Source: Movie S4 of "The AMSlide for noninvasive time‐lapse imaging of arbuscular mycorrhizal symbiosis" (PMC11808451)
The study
The authors built a 3D-printed, coverslip-bottomed growth chamber (AMSlide) in which a whole plant grows in sand with an arbuscular mycorrhizal fungus, so the same root cells can be imaged repeatedly without uprooting.

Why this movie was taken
It follows arbuscules (branched fungal structures inside root cells) in a rice root colonised by Rhizophagus irregularis in AMSlide 3, for comparison with other plant-fungus pairs. Green is eGFP-SCAMP, a rice protein reporter under its native promoter that marks the plasma membrane and the plant membrane around arbuscules in colonised cells. Magenta is autofluorescence. Each image is a maximum intensity projection of a confocal stack. Single panel; the printed clock is in days; the exact interval is not stated for this movie. Scale bar 20 µm. Some frames may be blends between timepoints.

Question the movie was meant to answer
How do the arbuscules in individual root cells change, if at all, over the days of imaging?

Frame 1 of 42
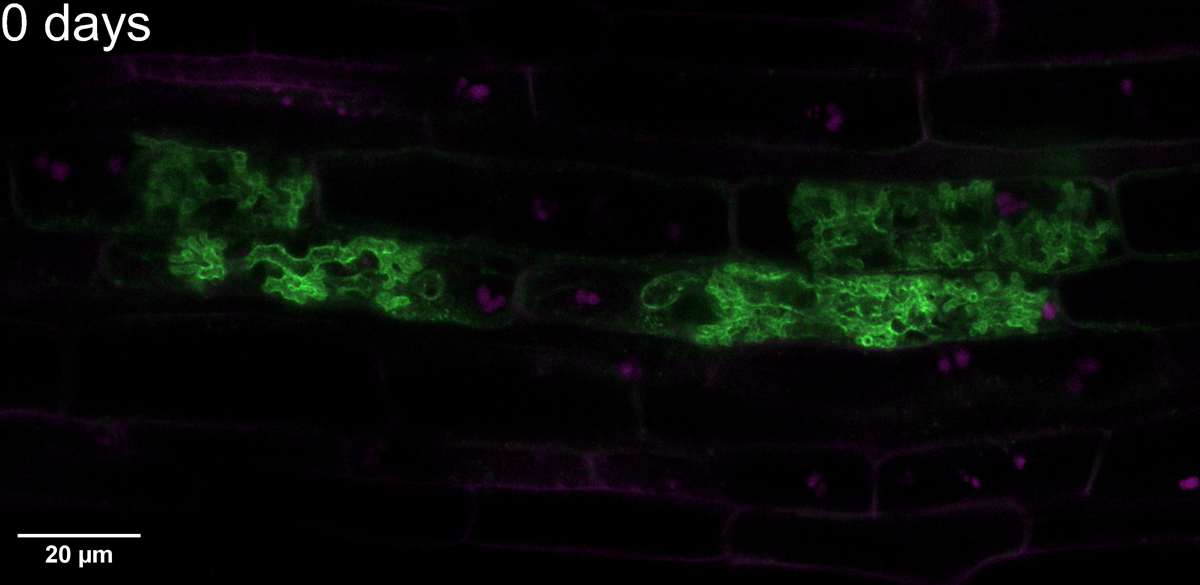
Rice root cortical cells are hosting *Rhizophagus irregularis* in the symbiosis through which, as known from other work, the fungus supplies phosphate and other minerals and receives plant lipids and sugars. A hypha penetrates the cell wall and branches repeatedly into an arbuscule, but never breaches the host membrane. The plant instead builds a periarbuscular membrane around each branch, creating a large exchange surface. eGFP-SCAMP labels this plant membrane, so the fungus appears only as the dark space it encloses. Most arbuscules followed with this reporter in rice collapsed within one or two days, though some lasted more than three (PMC13282384); following the same cells in an intact plant tests when and how that happens here.

At day 0, four cells in two adjoining files hold arbuscules with open, unfused outlines and small rings, probably branches seen end-on, indicating intact branches. The right-hand pair is most extensive, filling much of each cell; at the left end of the lower right one, a smooth, blunt outline about 5 µm wide is probably its trunk hypha. The lower left arbuscule is patchier, with clumps of fine branches joined by a winding, coarser stretch. Coarse branches with a few first fine ones mark a young arbuscule in this reporter line (PMC13282384), so it may still be growing, though one frame cannot establish its age. Small SCAMP-positive spots beside the arbuscules may be trafficking vesicles. Neighbouring cells lack arbuscules and show only faint SCAMP; the autofluorescent clusters within cells are possibly plastids.

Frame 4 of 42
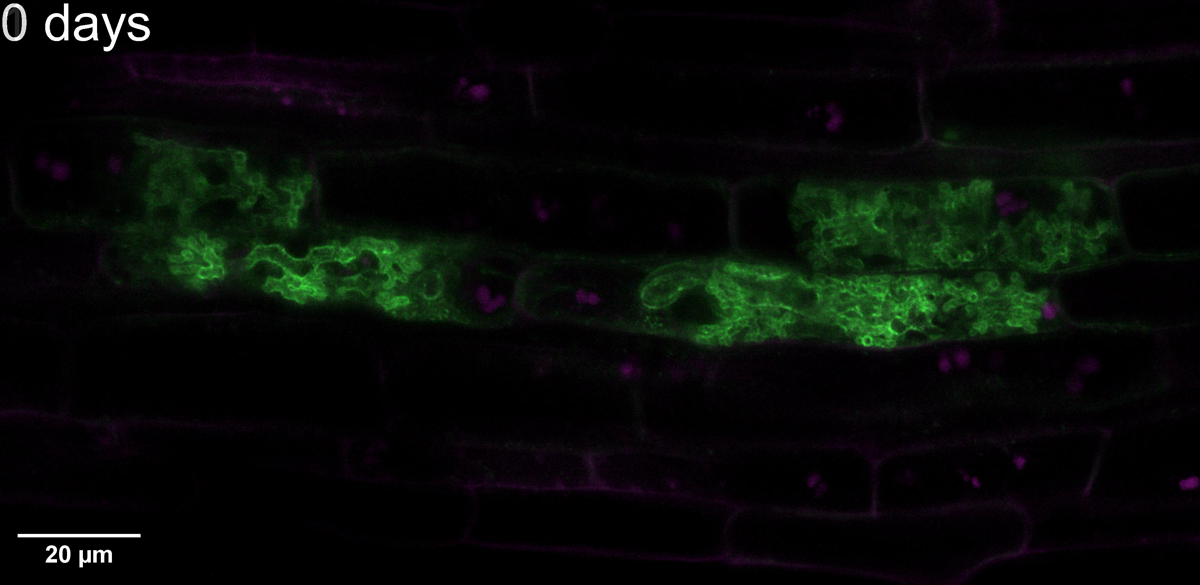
The arbuscules have not measurably changed, and the clock still reads day 0. In all four colonised cells the periarbuscular membrane keeps the same layout: the same branch outlines, the same winding stretch in the lower left cell, and the same small ring at the edge of the lower right cell. The rice cells therefore still enclose open fungal branches, with no sign of collapse or of new branches being added.

SCAMP looks slightly hazier between branches. A faint extra outline has appeared beside the loop at the left end of the lower right arbuscule, along with a dim spot in an uncolonised cell above the right-hand pair. These features overlie an unchanged pattern, so they are probably the next timepoint blending in rather than membrane being made now. They may hint at coming change, but need confirmation in a sharp, later frame.

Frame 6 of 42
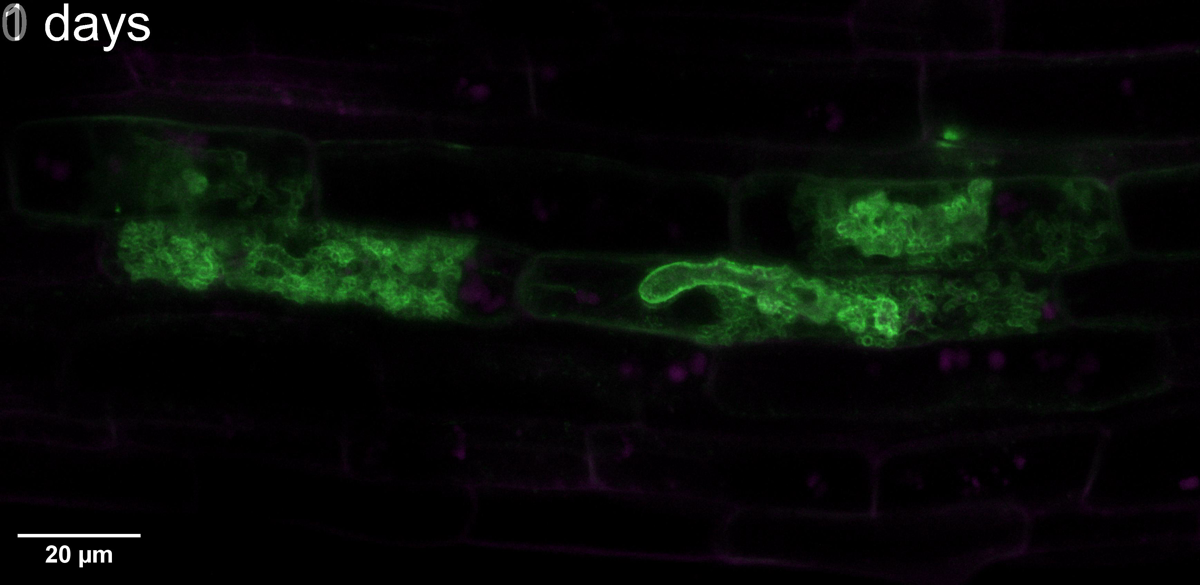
Within about a day, the four host cells have taken opposite courses, confirming the change hinted at earlier. The lower left cell is still building: its periarbuscular membrane now fills the former gaps and extends toward both ends, supporting the idea that this arbuscule was young and its fungus still branching.

The other three arbuscules are collapsing. In the upper right cell, SCAMP has drawn into a compact, lumpy mass; in the lower right, it gathers into a dense clump beside a blunt, membrane-lined tube, probably a trunk hypha; the upper left keeps only a small, dim mass. Fine branches lingering faintly around these are probably day 0 blending in. The upper left cell's outline remains, consistent with a surviving host. In *Medicago*, host hydrolases help digest ageing arbuscules; something similar may operate here. Adjacent cells differing this much suggests turnover is timed cell by cell.

The spot above the right-hand pair has brightened, so it is real, though its identity is unclear.

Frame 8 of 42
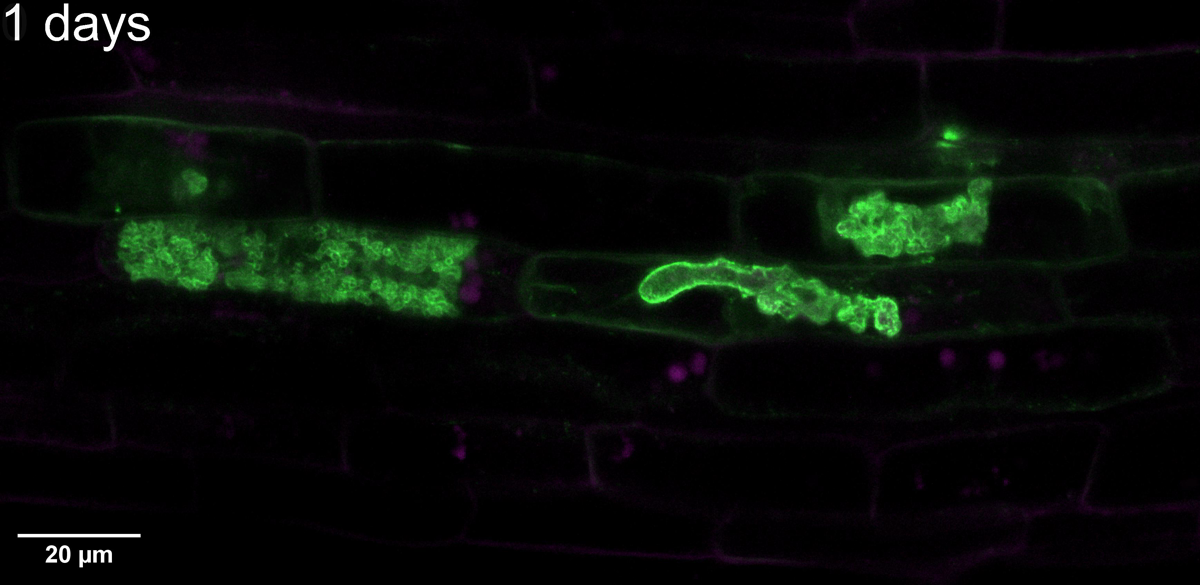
Day 1 is now free of the day 0 overlay, and three of the four host cells have lost nearly all their fine branches, so the faint ones in the last note were indeed leftover blending. The upper right cell keeps a dense mass of crowded, partly merged membrane outlines. The lower right keeps the smooth, blunt tube ending in rounded lumps, and the upper left little more than one small remnant. The tube lies where a dimmer, smooth outline stood at day 0, so it is probably the trunk hypha outlasting its fine branches, although a single day-long step cannot show the order directly.

The three hosts have also gained SCAMP at their own surface: free stretches of outline are now about 1.5 to 8 times brighter than at day 0, most strongly along the upper left cell, while the still-branched lower left host's end wall is unchanged. Fine SCAMP lines cross the cleared end of the lower right cell, probably transvacuolar strands. In this reporter line, plasma membrane and transvacuolar strand labelling marks late collapse (PMC13282384), so these hosts are probably alive and rearranging their membranes. Diffuse SCAMP beside the upper remnants may be membrane being taken back in, or out-of-focus signal.

The lower left cell, by contrast, is packed with small, distinct rings, as expected of a mature arbuscule. The bright spot lies against a cell wall, perhaps membrane gathered at a hyphal crossing point.

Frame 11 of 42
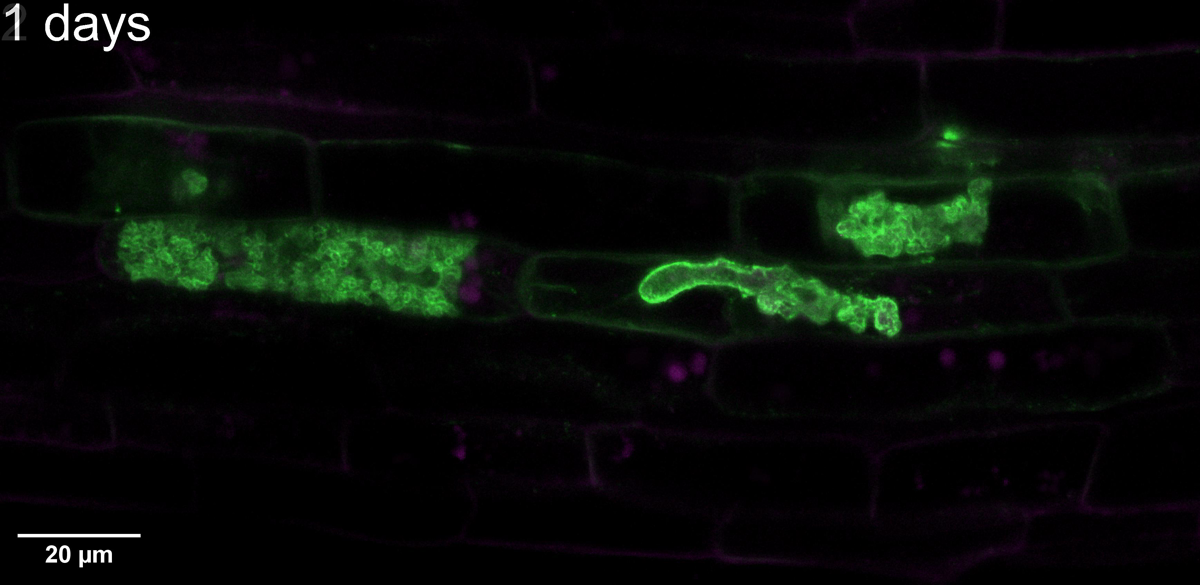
The symbiosis has not measurably moved on: the clock still shows day 1, with day 2 only starting to blend in. The three collapsing arbuscules keep the same remnants, namely the crowded mass in the upper right cell, the membrane-lined tube with its lumps in the lower right, and the single small body in the upper left. Each host cell's outline remains continuous.

The only hint of coming change is in the lower left cell, where faint SCAMP now spreads across several formerly dark gaps between branches and a curved outline appears beside the gap near its right end. The sharp rings of day 1 are still in place underneath, so this is probably the day 2 arrangement showing through, perhaps because branches have been added or have shifted. A small patch of autofluorescence also overlies this arbuscule near its right end, possibly a plastid that has moved. A sharp day 2 image is needed to tell whether this cell is still building or has begun to collapse.

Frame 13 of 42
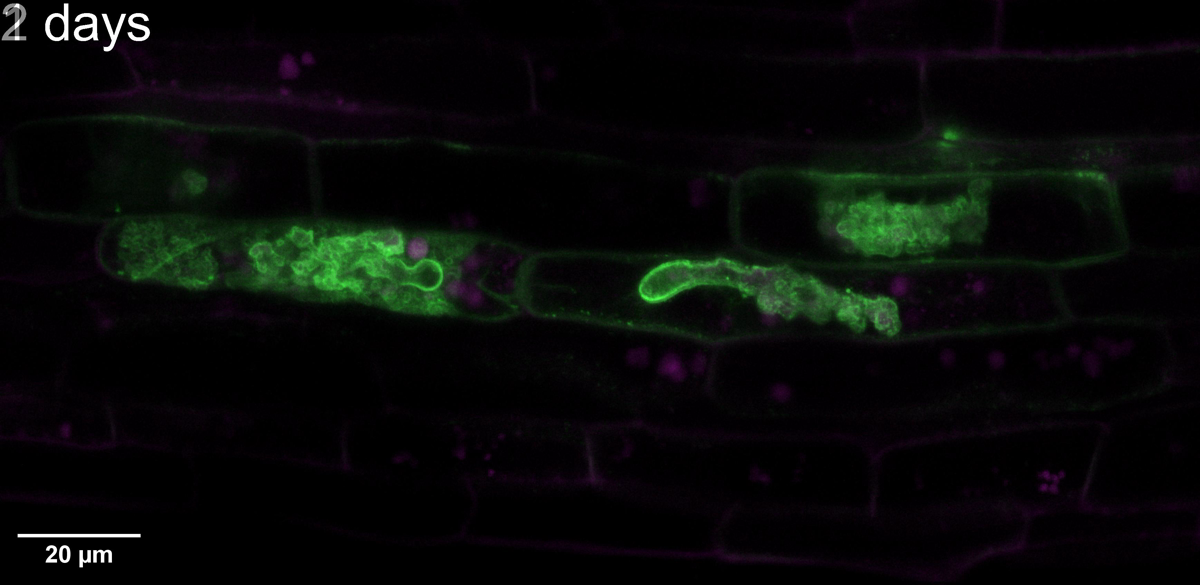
The lower left cell, the last one still building, is now losing its arbuscule too. As day 2 blends in, the small rings fade and SCAMP gathers into lumpy, merged contours in the middle of the cell. The curved outline becomes a smooth, rounded loop about 5 µm across at the right end of this mass. It lies where a dimmer ring of nearly the same size stood at day 0, so it is probably host membrane around a thick hypha that was there before the fine branches filled in and is exposed again as they disappear. The faint rings still around it are probably day 1 showing through. This arbuscule thus went from patchy to full to collapsing within about two days.

A single thin SCAMP-positive line crosses the cleared left end. It has no second wall, as a membrane-wrapped hypha would, and is more likely a transvacuolar cytoplasmic strand, which this reporter is known to label in late collapse (PMC13282384). The host's outline now shows at both ends, as it did in the other cells once their arbuscules had collapsed, consistent with a living cell.

In the upper right, the remnant dims and shrinks while its host's outline brightens further, as if membrane protein were being withdrawn from the remnant and more were reaching the cell surface, although separate synthesis could also do this. The lower right tube persists.

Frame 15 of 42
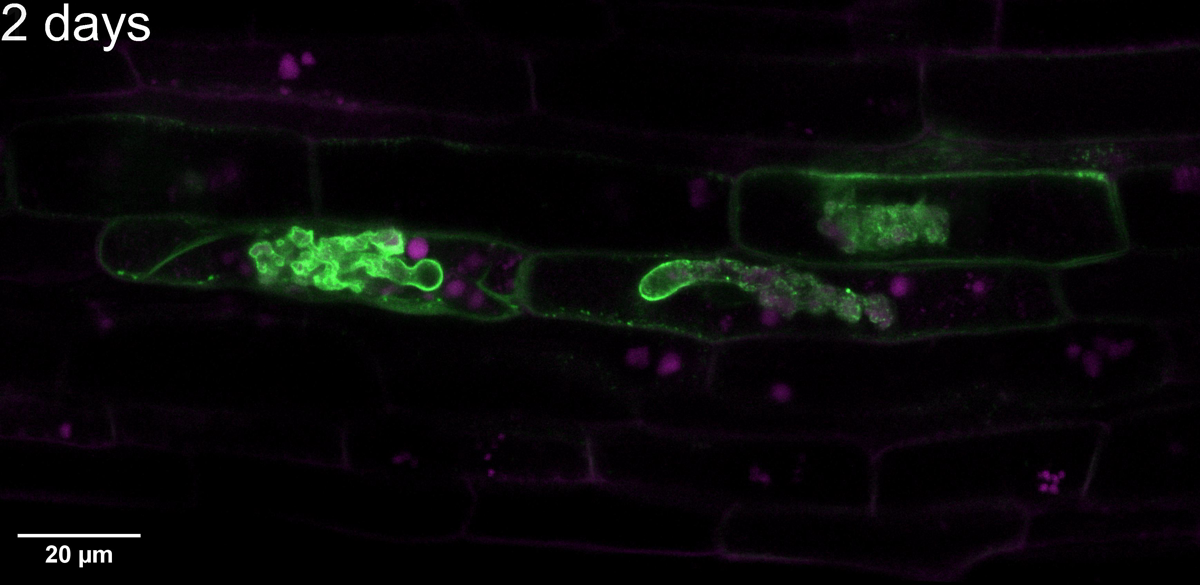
Day 2 is now sharp and confirms that the lower left cell has lost its fine arbuscule branches within about a day of being packed with them. Its small rings are gone from both ends, and the SCAMP-covered area has fallen from about 480 to 300 µm², while SCAMP still strongly outlines the remaining lumps and the rounded loop joined to them by a narrow neck. The host therefore still wraps the collapsed fungus in membrane, so clearance probably comes after collapse. Its own outline has more than doubled in brightness, a day after the other three hosts' outlines rose and in step with its own arbuscule's collapse. Bright SCAMP spots now dot this cell's surface and the lower right cell's, as known for late collapse in this line (PMC13282384).

The cells that collapsed first are further along. The upper right remnant is smaller and dimmer, and the upper left body is a faint mass. In the lower right, the lumps have lost about 60% of their SCAMP, exposing an autofluorescence that is weak at day 1, perhaps from degrading fungal material, while the tube's blunt end keeps about 80% of its SCAMP; this supports the trunk outlasting the branches. All four hosts have continuous outlines, consistent with survival.

The bright spot above the right-hand pair is gone, leaving faint haze, so that membrane accumulation was transient or moved out of the imaged depth.

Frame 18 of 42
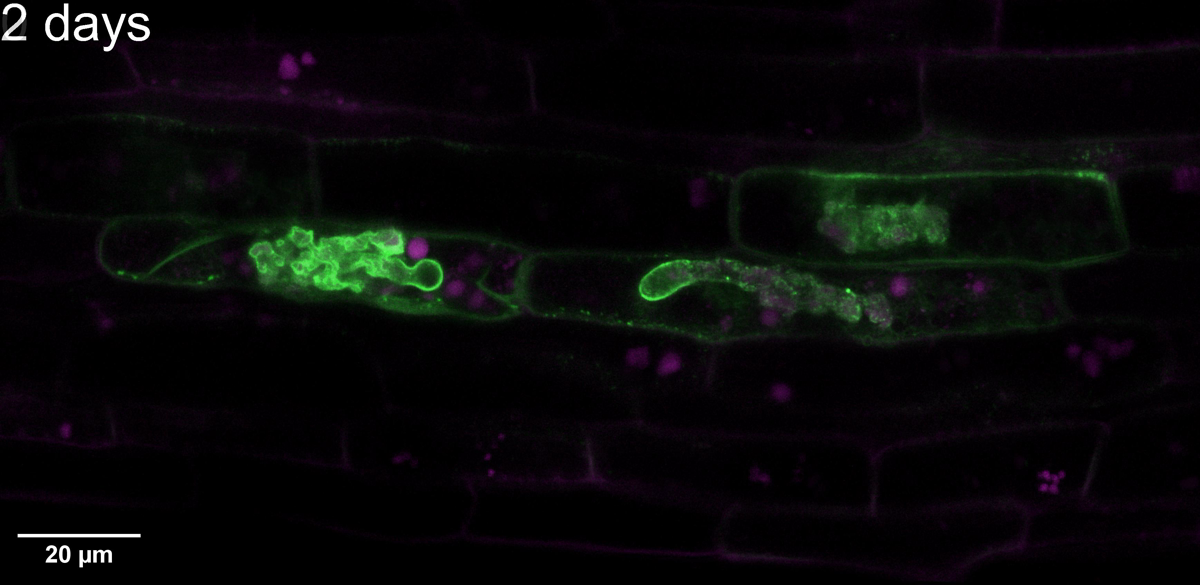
The four host cells hold the same collapsed arbuscules as the clock still reads day 2, and nothing has progressed since the sharp day 2 view. The upper right mass, the lower right tube with its lumps, and the lower left mass with its rounded loop all keep their shapes and SCAMP outlines. The small body in the upper left cell is still there as a dim, partly autofluorescent mass, so this host has not visibly finished clearing its fungus.

Faint SCAMP now lies around the lumps and through the formerly dark right half of the lower right cell, with a small ring against its lower wall. This pattern matches the branches that filled the cell at day 0, including that ring, so it is the original arbuscule blending in as the movie turns back to its start rather than a new hyphal branch or a rearrangement of the host. The same faint day 0 pattern overlies the other cells. Within the days imaged, the collapsed arbuscules are therefore the end point.

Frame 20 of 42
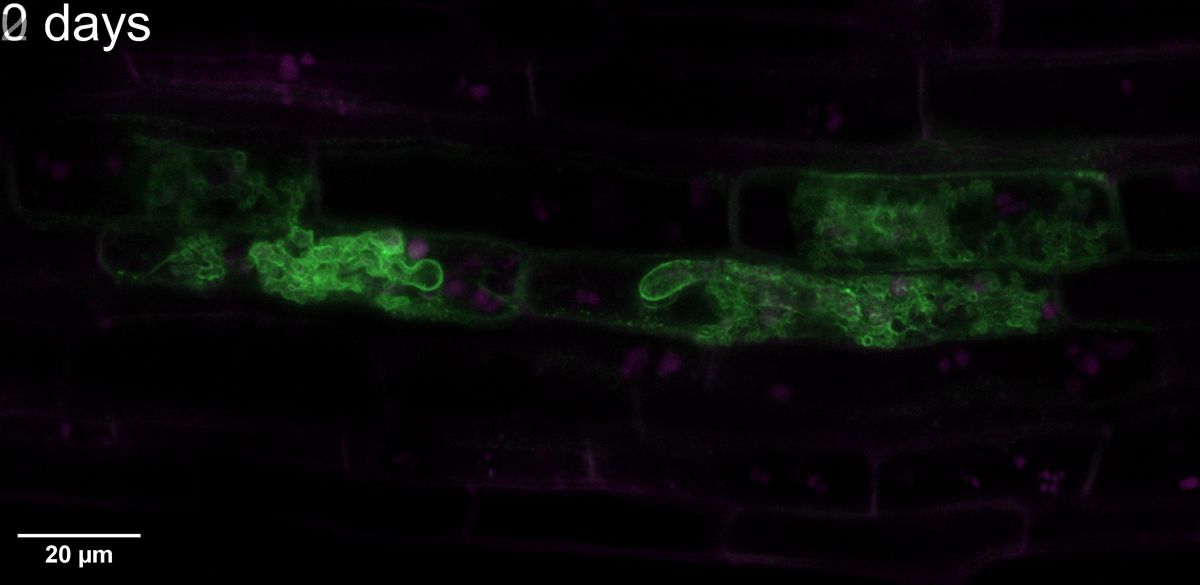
The rice cells are not rebuilding their arbuscules: the movie is returning to its start, as the clock now blends 2 with 0. The fine branches reappearing in three cells, the lower right's small edge ring and the lower left's separate clump all match day 0, while day 2 remnants remain superimposed.

Day 2 is therefore the last state seen so far, with all four arbuscules collapsed and no regrowth shown. The overlap does add one useful comparison: the upper and lower right remnants lie within the area their branches once filled, so these arbuscules shrank largely in place. In the lower left cell, the thin strand crosses the site of the early clump, but its single line running from the cell's edge toward the collapsed mass still fits a transvacuolar strand of host cytoplasm better than a leftover hypha, which should carry a membrane outline on both sides.

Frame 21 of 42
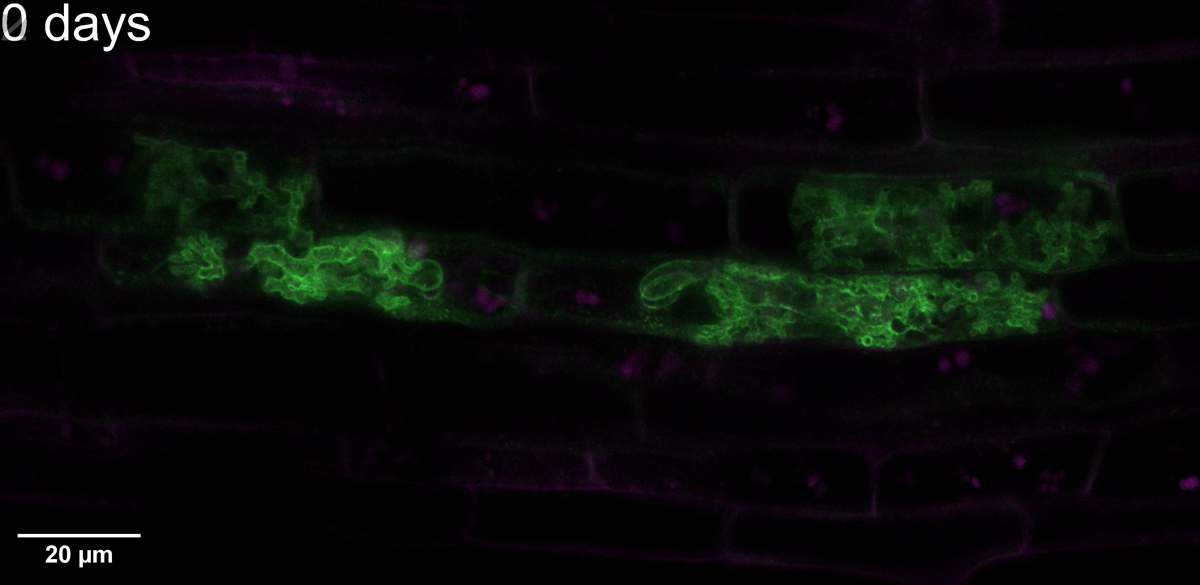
No new biology occurs here: the replay has moved further into day 0, with only faint day 2 remnants left, so the sharpening branches are the original arbuscules, not regrowth.

The comparison does show what collapse changed. The upper right host's SCAMP-labelled outline weakens as day 2 fades, so its plasma membrane signal was stronger after collapse than before, by up to about threefold on free stretches of its outline. Focus alone is unlikely to explain this, because each host's outline rose only once its own arbuscule had collapsed and uncolonised neighbours showed no comparable rise; the cell may have redirected SCAMP from the lost periarbuscular membrane to its surface, or made more. In the lower right cell, the loop at the arbuscule's left end lies where the day 2 tube stood, so the probable trunk hypha was already there and outlasted its branches. In the lower left, the day 2 loop overlaps the small day 0 ring, offset only by the root's slight shift between days, so here too a thick hypha was probably present from the start and outlasted the fine branches.

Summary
Rice root cells wrap each fungal branch in periarbuscular membrane, labelled by SCAMP, creating the surface where nutrients are known to be exchanged. At day 0, four neighbouring cells held branched arbuscules. By day 1, three had lost nearly all their fine branches: the upper right kept a compact mass, the lower right a blunt, membrane-lined tube with lumps, and the upper left one small body. The lower right's SCAMP-covered area fell from about 670 to 280 µm². Meanwhile the lower left arbuscule grew from patchy to nearly filling its cell (about 340 to 480 µm²). By day 2 it too had collapsed (about 300 µm²), into a brightly lined mass ending in a rounded loop. The older remnants shrank or lost SCAMP, but even the upper left's remained as a dim body. As each arbuscule collapsed, its host's own surface gained SCAMP. Continuous host outlines are consistent with survival, though viability was not tested. Work in *Medicago* links host hydrolases to arbuscule degeneration (PMC9554486); that process is not visible here. The movie holds three daily images joined by blends; from frame 18 day 0 blends back in, and the second half repeats the first, so renewed branches are a replay, not regrowth.

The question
Individual arbuscules changed greatly within a day, and neighbours were out of step. Three went from branched to collapsed between days 0 and 1 (frames 1 and 8); the fourth expanded over that interval, then collapsed by day 2 (frame 15). This fits the one- or two-day spans of most arbuscules followed with this reporter in rice (PMC13282384). The movie clearly shows growth, collapse and remnant shrinkage in the same cells. It only partly answers how: steps between daily images are missing, blended frames are not true intermediates, and the ages of three arbuscules are unknown. No cell was followed from fungal entry, and four cells cannot give a general lifespan or the comparison with other plant-fungus pairs.

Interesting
First, SCAMP strengthened at each host's surface when its own arbuscule collapsed: in three cells by day 1, in the lower left only by day 2, without a comparable rise in uncolonised neighbours. The upper left's outline dimmed again by day 2. Plasma membrane, transvacuolar strand and spot labelling is known for late collapse in this line (PMC13282384). Whether the host redirects membrane protein or makes more is unknown. Confidence is good for the timing, low for the cause; photoconvertible SCAMP and a second plasma-membrane marker would test this.

Second, between days 1 and 2 the lower right's lumps lost about 60% of their SCAMP and the tube's blunt end only about 20%, while autofluorescence became evident in the lumps. Some of the autofluorescence signal follows SCAMP brightness, so the size of its rise is approximate. Trunk and branch membranes may be dismantled separately. The difference is clear, its cause uncertain; imaging trunk- and branch-domain markers with a fungal wall stain would help.

Third, the lower left's rounded loop coincides with a small ring of nearly the same size already present at day 0, much as the lower right's tube coincides with a day 0 outline. Thick hyphae may therefore persist through both growth and collapse. Confidence is moderate for the lower right and low for the lower left, where fine branches hide the loop at day 1; hourly three-dimensional imaging with fungal wall and viability stains would test this.

